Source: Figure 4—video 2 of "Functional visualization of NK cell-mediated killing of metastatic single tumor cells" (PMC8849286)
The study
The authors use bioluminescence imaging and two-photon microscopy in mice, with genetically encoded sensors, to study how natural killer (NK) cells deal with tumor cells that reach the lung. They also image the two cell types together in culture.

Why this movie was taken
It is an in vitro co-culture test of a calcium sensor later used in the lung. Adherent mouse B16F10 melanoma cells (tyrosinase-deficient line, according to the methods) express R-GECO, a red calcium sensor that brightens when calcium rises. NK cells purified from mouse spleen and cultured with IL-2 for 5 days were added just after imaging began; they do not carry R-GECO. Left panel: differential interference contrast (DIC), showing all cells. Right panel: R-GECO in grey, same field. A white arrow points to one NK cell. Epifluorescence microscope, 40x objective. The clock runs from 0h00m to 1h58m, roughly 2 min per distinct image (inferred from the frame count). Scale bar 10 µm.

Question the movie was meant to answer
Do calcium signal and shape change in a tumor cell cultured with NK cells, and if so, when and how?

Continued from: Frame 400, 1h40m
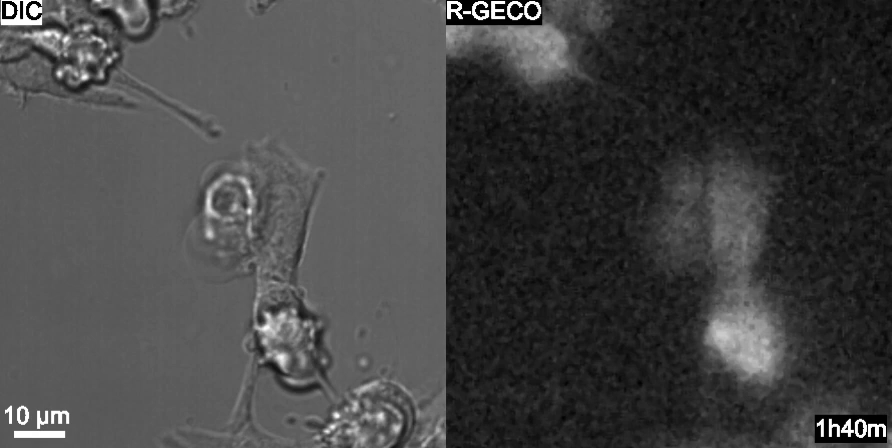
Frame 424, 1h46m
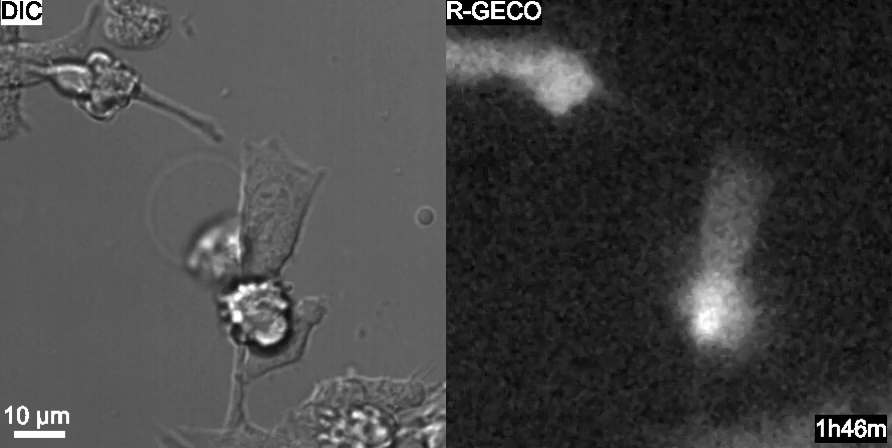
The first target has finished emptying, and a second dying tumor cell probably lyses too. The ghost's residual R-GECO is gone by 1h42m, so 1h40m caught the leak midway. By then its thin membrane has ballooned to just over 20 µm, with the collapsed core left against the middle cell, and it stays that size through 1h46m, probably a swollen blister no longer able to hold protein.

Beside the upper neighbour, a smooth, rounded R-GECO-positive cell, probably the one that surged at 1h2m and was blebbing by 1h24m, swells into view by 1h42m. It turns granular and loses its signal between 1h44m and 1h46m, suggesting rupture about 44 min after its surge; calcium recovery alone would not readily explain the texture change. It left view in between, so its identity is not certain.

The lowest cell compacts further and brightens, first in a small patch on one side and then more broadly. Its total signal does not rise, so compaction is the likelier cause, though a local calcium rise cannot be excluded. An R-GECO-negative lobe emerges beneath it at 1h44m and spreads into a thin sheet by 1h46m, probably an NK cell crawling out, which favours its having slipped among the tumor cells.

The middle cell stays spread, without a surge, even beside the ghost, so leaked contents have not visibly harmed it.

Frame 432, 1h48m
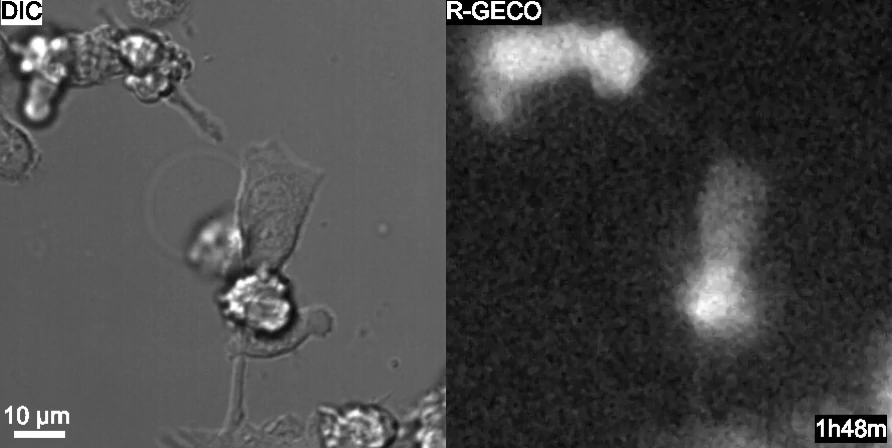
The upper neighbour has lost its hold at the far end, so its still-blebbed body recoils about 10 µm toward the strap within one roughly 2-min interval. Its formerly stretched far side now comes into view as a bright cluster of blebs, some of them R-GECO-positive and therefore tumor cytoplasm. A thin process at the near end keeps its tip in place and shortens as the body moves in, so sudden adhesion failure under cortical tension probably drove the jump. R-GECO brightens along the whole body. Recoil thickens the cytoplasm, but a late calcium rise is also possible, and retained sensor argues against lysis so far.

The flat neighbours likewise draw their remaining sheet into separate knobbly bodies, while R-GECO brightens at the field edge beside them.

The lowest cell's bright patch eases slightly, which weakens the case for a building local calcium overload. The probable NK cell beneath it narrows its sheet but keeps contact. The middle cell remains spread, without a surge.

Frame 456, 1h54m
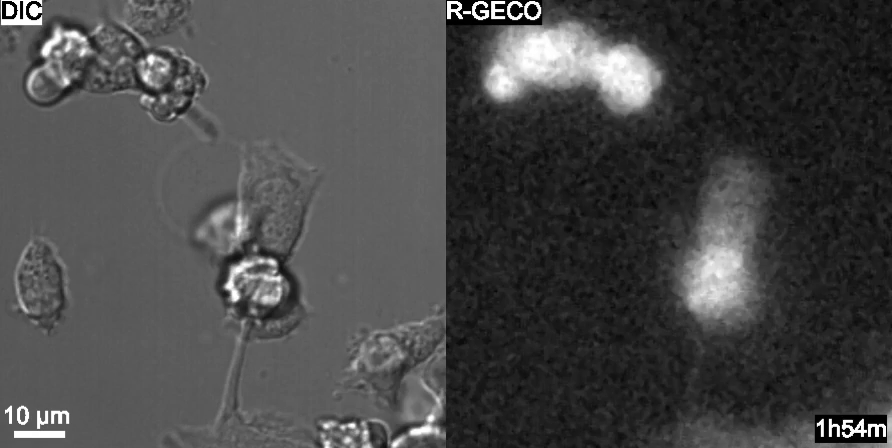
The upper neighbour is probably entering the late calcium rise that preceded the first target's lysis. About 58 min after its own surge, its R-GECO climbs stepwise along the whole body and approaches saturation. Most of the recoil was over by 1h48m, so thickening alone explains this less well, though compaction continues. A far-end bleb swells into a smooth, round, R-GECO-bright lobe, probably because weakened cortex and failing volume control let cytosol and water push the membrane out. The retained sensor shows that the cell has not lysed.

The lowest cell becomes rounder and less sharply blebbed, still tethered by a taut fibre. Its R-GECO only fluctuates, so overload is not established. The probable NK cell beneath it pulls in its side lobe but leaves a thin skirt.

Two other R-GECO-negative, probably NK, cells keep searching: one crawls about 25 µm through open space, rounding up and re-elongating as it goes, and one arrives broad and ruffled beside the dying flat neighbours. The middle cell remains spread, without a surge.

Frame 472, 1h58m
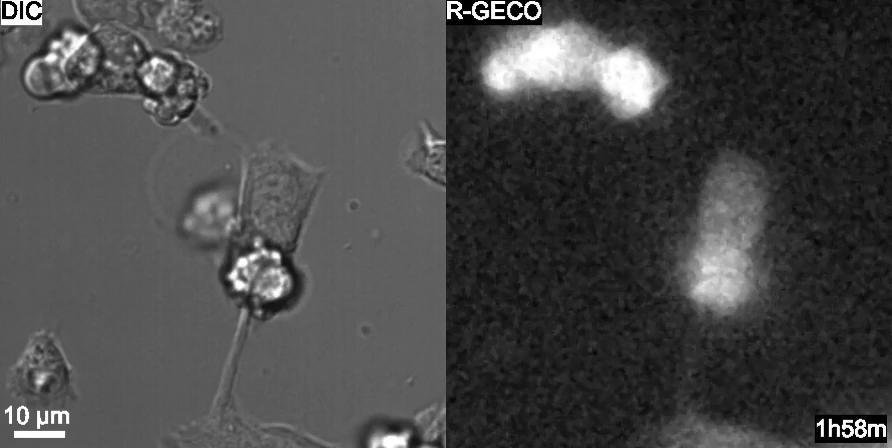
The upper neighbour stays in its late calcium rise without lysing. R-GECO keeps strengthening and saturates parts of the cell by 1h58m, about an hour after its surge, while its area barely changes, so thickening is not the main cause. Its rounded far-end lobe also keeps sensor, so its membrane still holds protein.

The probable NK cell beneath the lowest cell shifts its skirt by 1h56m and is no longer visible by 1h58m. It has probably left or tucked underneath, and no further surge accompanies this. That target remains blebbed and tethered. The lysed cell's core drifts a few micrometres from the middle cell, which is still spread without a surge.

R-GECO-negative, probably NK, cells keep searching, one crawling at roughly 4 µm/min.

Across this movie, brief calcium rises with NK-sized cells nearby precede contraction and blebbing by minutes in four cells, and lysis, where seen, comes much later. The flat neighbour collapsed under an NK cell without a clear surge being caught. Contact alone is insufficient. Perforin and granzymes remain the likely cause, but neither was measured.

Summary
NK cells crawl over the melanoma cells, stop at some, and probably deliver perforin and granzymes, which this movie does not measure. The arrowed NK cell touches its target by 0h24m. R-GECO surges throughout that cell at 0h26m and is back to its pre-contact level by 0h28m, so the cell can still clear calcium. It collapses by 0h32m, and the NK cell separates by 0h44m.

The sequence recurs beside NK-sized bodies. The upper neighbour surges at 0h56m and blebs by 1h04m; the lowest strap cell surges at 1h00m and blebs by 1h12m; the cell above the upper neighbour surges at 1h02m and blebs by 1h24m. The flat neighbour blebs by 1h34m under an NK cell without a clear surge; the flare at 1h26m was in a separate cell at the field's edge.

Death then proceeds slowly, as in apoptosis followed by secondary necrosis. The first target's calcium rises again, saturating much of it by 1h16m, and its sensor escapes by 1h40m, about 74 min after its surge. The cell that surged at 1h02m probably ruptures by 1h46m. The upper neighbour shows a late rise from about 1h50m to 1h54m but keeps its sensor. The middle cell stays spread throughout.

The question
Yes: both change, calcium first. A large, brief, cell-wide rise appears no more than about 4 min after first contact (0h24m to 0h28m). Retraction or blebbing begins about 2 to 12 min after the surge in three cells (0h28m to 0h32m, 1h02m to 1h04m, 1h10m to 1h12m), with blebs at about 20 min in a fourth, while lysis comes much later (1h40m).

The movie answers clearly for the first target and partly in general. Later attackers are often hard to identify, and saturation hides the peaks. With 2-min sampling short transients can be missed; perforin-dependent rises in this line hit by T cells last a median of 30 s (PMC8410835). R-GECO brightness also rises as cells thicken. Without an NK-free or perforin-deficient control here, the movie shows order and association, not the cause.

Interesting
1. The first target shows two calcium phases: a brief surge, then a sustained rise before lysis. The late rise is not just thickening, since total signal climbs while area hardly changes. It could report failing pumps or membrane. I am fairly confident in the pattern for this cell, but not its cause. Test with a ratiometric sensor, a membrane-impermeant dye and a caspase reporter.

2. The middle cell survives NK contact and dying neighbours without a seen surge. It may carry less activating or more inhibitory ligand, or the contacts may have been too brief. Its survival to 1h58m is clear; resistance is a guess. Test by staining NK ligands after imaging, with faster calcium imaging and an NK degranulation reporter.

3. The lowest cell surges again at 1h30m while already blebbing, and largely recovers by 1h32m as a probable NK cell emerges beneath it. NK cells may hit dying targets repeatedly. With cytotoxic T cells, 90% of single calcium events in B16F10 cells are survived and hits add up (PMC8410835), yet here the four cells seen to surge in view all collapsed, most after one seen surge. I am sure of the second surge, less of a second hit, and unseen hits are possible. Test with labelled lytic granules, perforin-deficient NK cells and faster imaging.

